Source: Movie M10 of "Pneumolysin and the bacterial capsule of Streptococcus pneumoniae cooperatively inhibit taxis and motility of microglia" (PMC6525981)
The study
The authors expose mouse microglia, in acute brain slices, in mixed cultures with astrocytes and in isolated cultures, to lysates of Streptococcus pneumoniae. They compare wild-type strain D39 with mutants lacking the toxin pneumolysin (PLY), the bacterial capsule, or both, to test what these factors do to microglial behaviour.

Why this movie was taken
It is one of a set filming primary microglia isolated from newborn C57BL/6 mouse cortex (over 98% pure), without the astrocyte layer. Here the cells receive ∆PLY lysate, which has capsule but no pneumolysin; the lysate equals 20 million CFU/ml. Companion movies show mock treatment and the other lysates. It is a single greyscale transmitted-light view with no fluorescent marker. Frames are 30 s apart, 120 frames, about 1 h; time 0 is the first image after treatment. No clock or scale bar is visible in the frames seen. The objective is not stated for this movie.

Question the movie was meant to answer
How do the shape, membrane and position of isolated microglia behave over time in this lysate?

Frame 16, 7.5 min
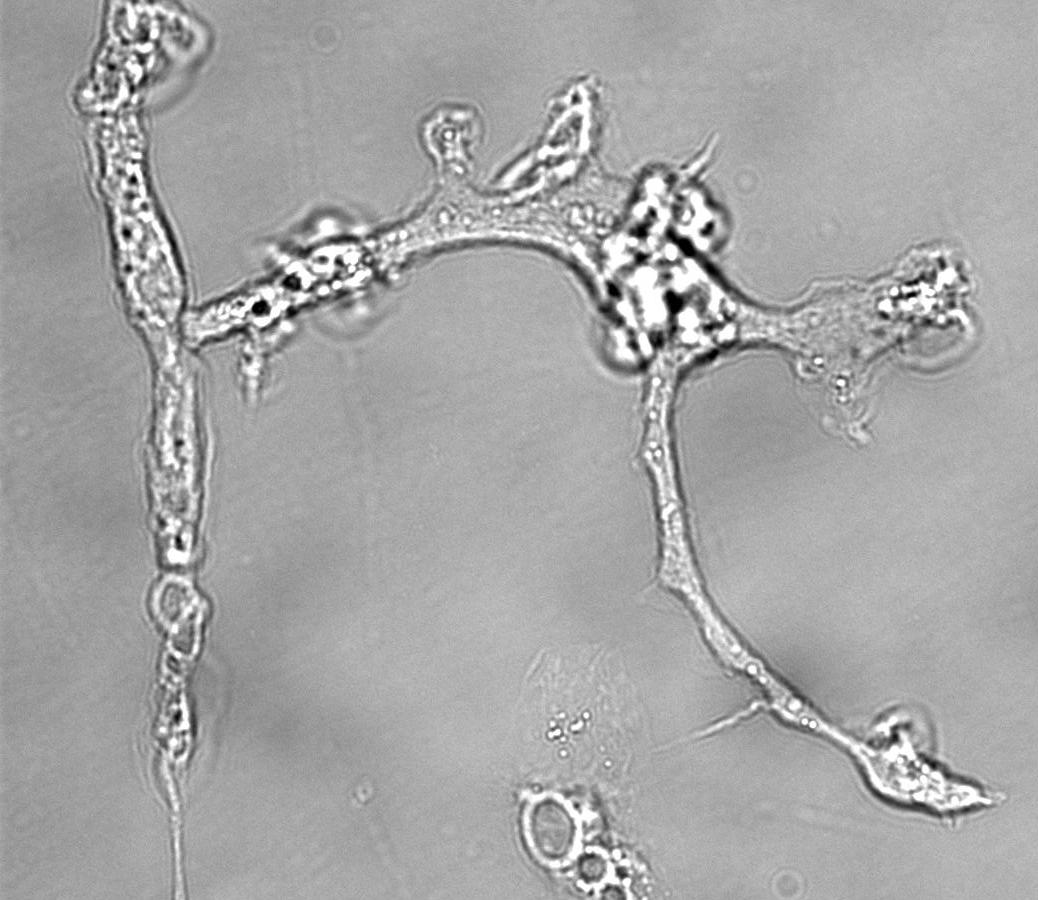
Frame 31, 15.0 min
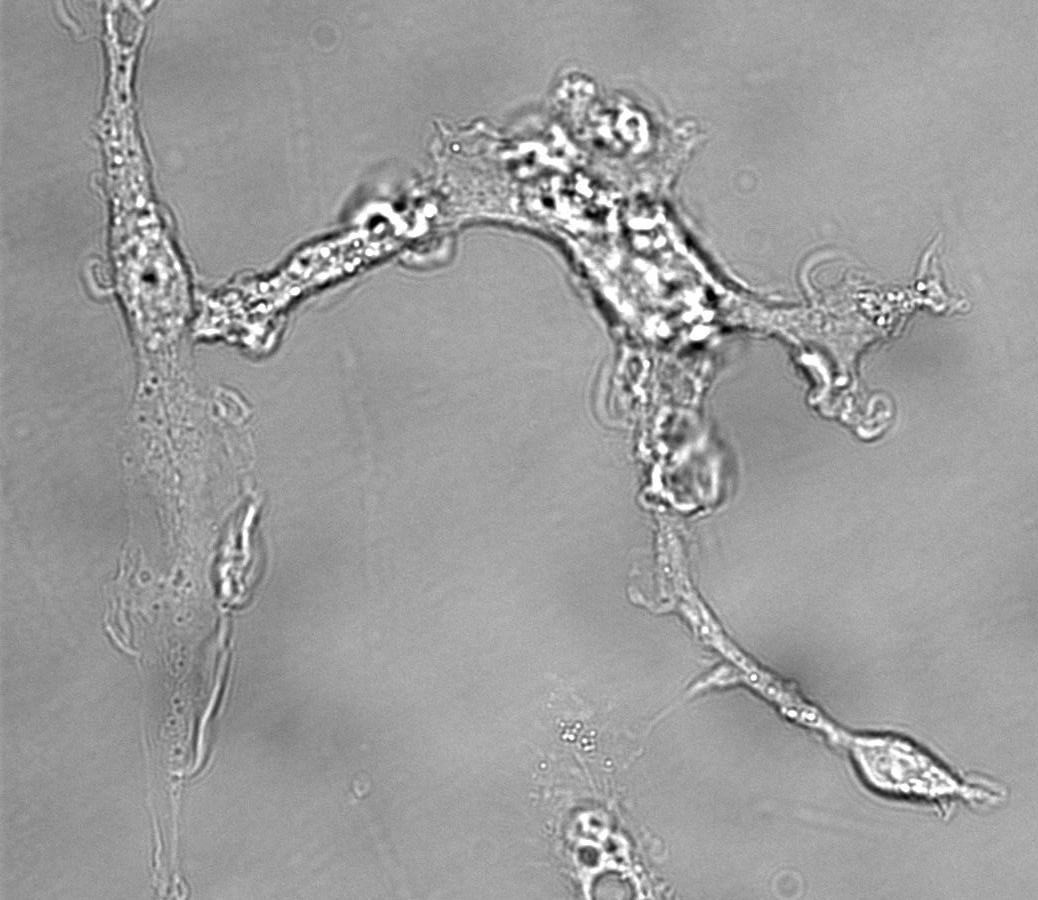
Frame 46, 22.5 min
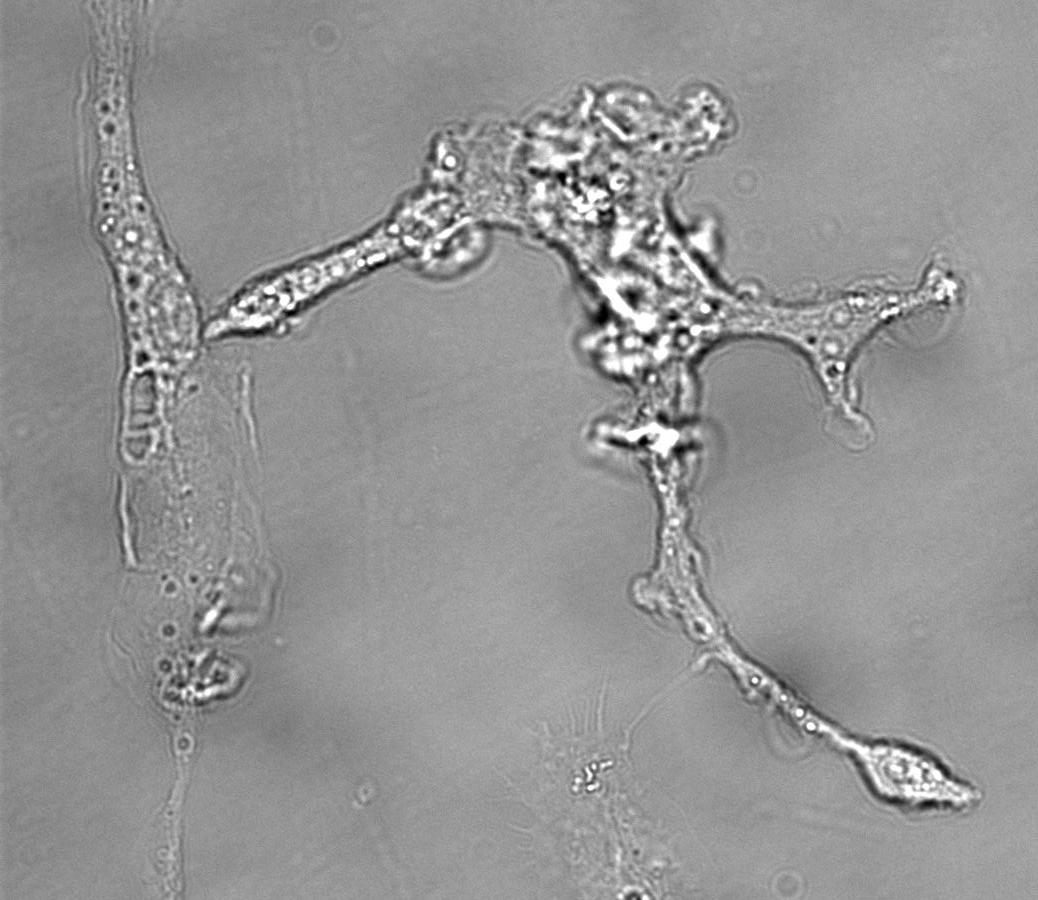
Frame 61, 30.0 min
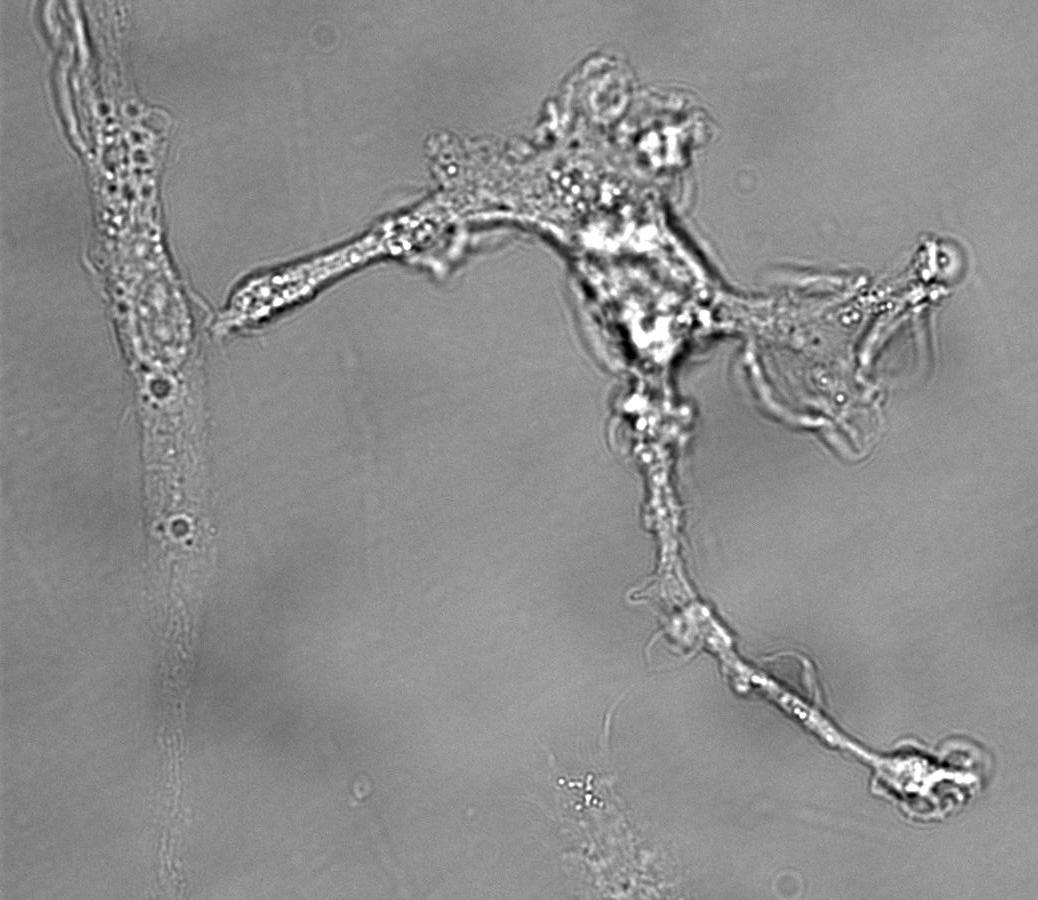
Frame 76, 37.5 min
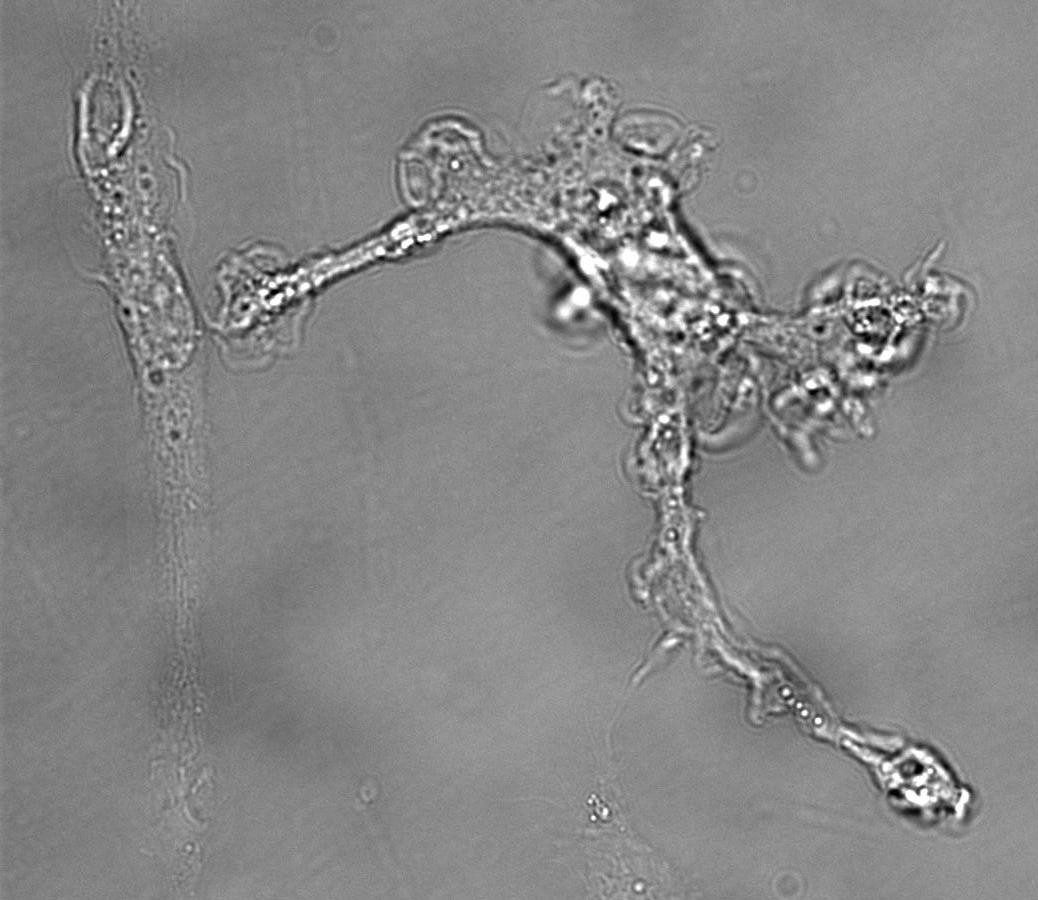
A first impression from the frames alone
A folded flank divides into a ladder of compartments that becomes one vacuole. A flank fold doubles back and encloses several smooth-walled compartments stacked end to end along the cell axis (clear at 22-25.5 min). Their cross-walls then disappear, leaving one round vacuole by 28.5 min. Stacked loops recur in this cell: a loop plus round vesicle in the upper process at 39-40.5 min, and a two-part loop below the nucleus at 41-47 min. The usual textbook macropinosome is a single closing cup. A long fold that zips along the flank and pinches into a chain, followed by fusion of the chain, would be a different geometry of uptake suited to a narrow process. Alternatively, the cross-walls are creases in one open fold that simply smooth out.

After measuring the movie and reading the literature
One fold, several pockets, often with different fates
Folds on one narrow microglial cell closed into rows of pockets; in two of four such rows one pocket survived as a round vesicle while its neighbour vanished, rather than all the pockets joining into one vacuole.

What cannot be tested comes first: this is single-plane transmitted light at 30 s, with no fluid dye. Whether any pocket was sealed, passed its contents on or released them is inference. Everything below comes from one cell.

Microglia throw up ruffles that can close into fluid-filled vesicles. The first reader saw a side fold of a spindle-shaped cell divide into a ladder of pockets and proposed that these fused into one vacuole. The ladder is real; the final fusion is not supported.

The fold doubles back at about 20-22 min and encloses smooth-walled pockets. Two cross-walls are resolved in seven consecutive frames, f46-52, without drift or focus change. One wall is then lost: the thin middle band joins the lower pocket (799 to 1322 px2), leaving the upper unchanged. This counts in favour of some joining, although the band may be a mere crease.

At the decisive step, f53-54, the remaining wall stays (contrast 29.8, then 28.5), while the end wall of the lower pocket falls to background (29.4, then 6.5). The upper pocket gains neither area (1630, then 1535 px2) nor darkness at that step, then rounds into the vacuole seen at 28.5 min. As far as outlines show, the vacuole descends from the upper pocket alone.

I found four divided folds in this cell. In two, one pocket was kept and its neighbour lost (this row, and a loop in the upper process). In one, both pockets survived as separate vesicles that touched for five minutes without visible fusion; that speaks against fusion, but also against loss as a rule. In the fourth, an early row at f14-20, the fate could not be read. None of the three readable rows fused completely.

No such row was seen in the mock, double-mutant, capsule-less or D39 movies, which were sampled, not searched frame by frame. With one field per condition, nothing follows about the lysate.

The source paper speaks only of ruffles, and Fig. 5d crops this cell to a sliver; Fig. 6 and Fig. S1 show no such sequence. The nearest paper opened, light-sheet imaging of macrophages, already reports several macropinosomes along one ruffle, and failed cups collapsing under PI3K inhibition. What is left as new is small: shared flat walls in a microglial fold, and neighbouring pockets with different fates in two of four folds. Fluid dye with rapid 3D imaging would show whether the lost pockets were ever sealed.

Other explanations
1. Row fuses into one vacuole (first reader), about 12%. For: wall lost at f52-53. Against: 0 of 3 readable rows fuse completely; at f53-54 the wall stays and the pocket beyond it goes, with no gain in the neighbour's area or core darkness. Transfer hidden in height is not excluded.
2. Creases in one open fold that smooth out, about 20%. For: flat pockets, and the close double line (f46-52) may be two edges of one ridge; this explains the middle band as well as fusion does. Against: parts on the two sides have different fates, and in row 3 both become round vesicles.
3. Focus, drift or compression, about 3% for f53-54 (drift at most 0.2 px, focus unchanged). It does limit row 4 and frames 86, 89, 100, 106, which were not used for decisions.

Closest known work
Nearest, opened: PMC8355319, light-sheet of macrophages. Same: a single ruffle area frequently gives multiple macropinosomes, forming along the length of a ruffle near its base; cups that look formed can fail to seal and collapse when PI3K is inhibited. Left as new: a microglial cell, a row of flat pockets with shared straight walls, and different fates of neighbours within one fold without an inhibitor.
Opened by passage: PMC7614961, Dictyostelium: repeated closures from one cup, splitting domains, failed cups; no side-by-side kept and lost pockets in the passages read.
Abstracts only: PMC7616836, PMC4310286, PMC8203412. No microglial report of a divided fold was found in six searches of open titles and abstracts, which is weak evidence of absence.

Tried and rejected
Threshold flood-fill of pocket interiors leaked and was replaced by a closed bright-path trace. That trace gives a positive control at f53 (contrast 32, 100% of path above background) and loses coherence at f54 (12, 71%), but it reached its radius limit for the small upper vesicle, so the dark-ring radius was used. Pocket volumes: not measurable without height. Rate comparison between lysates: rejected, one field per condition with different cell shapes and contrast. D39 loop plus vesicle as a repeat: rejected, the vesicle (f45) precedes the loop (f46-47). Early row f14-20 as support: rejected, fate unreadable. My earlier wording that the kept pocket is usually next to the nucleus is dropped: only two cases.

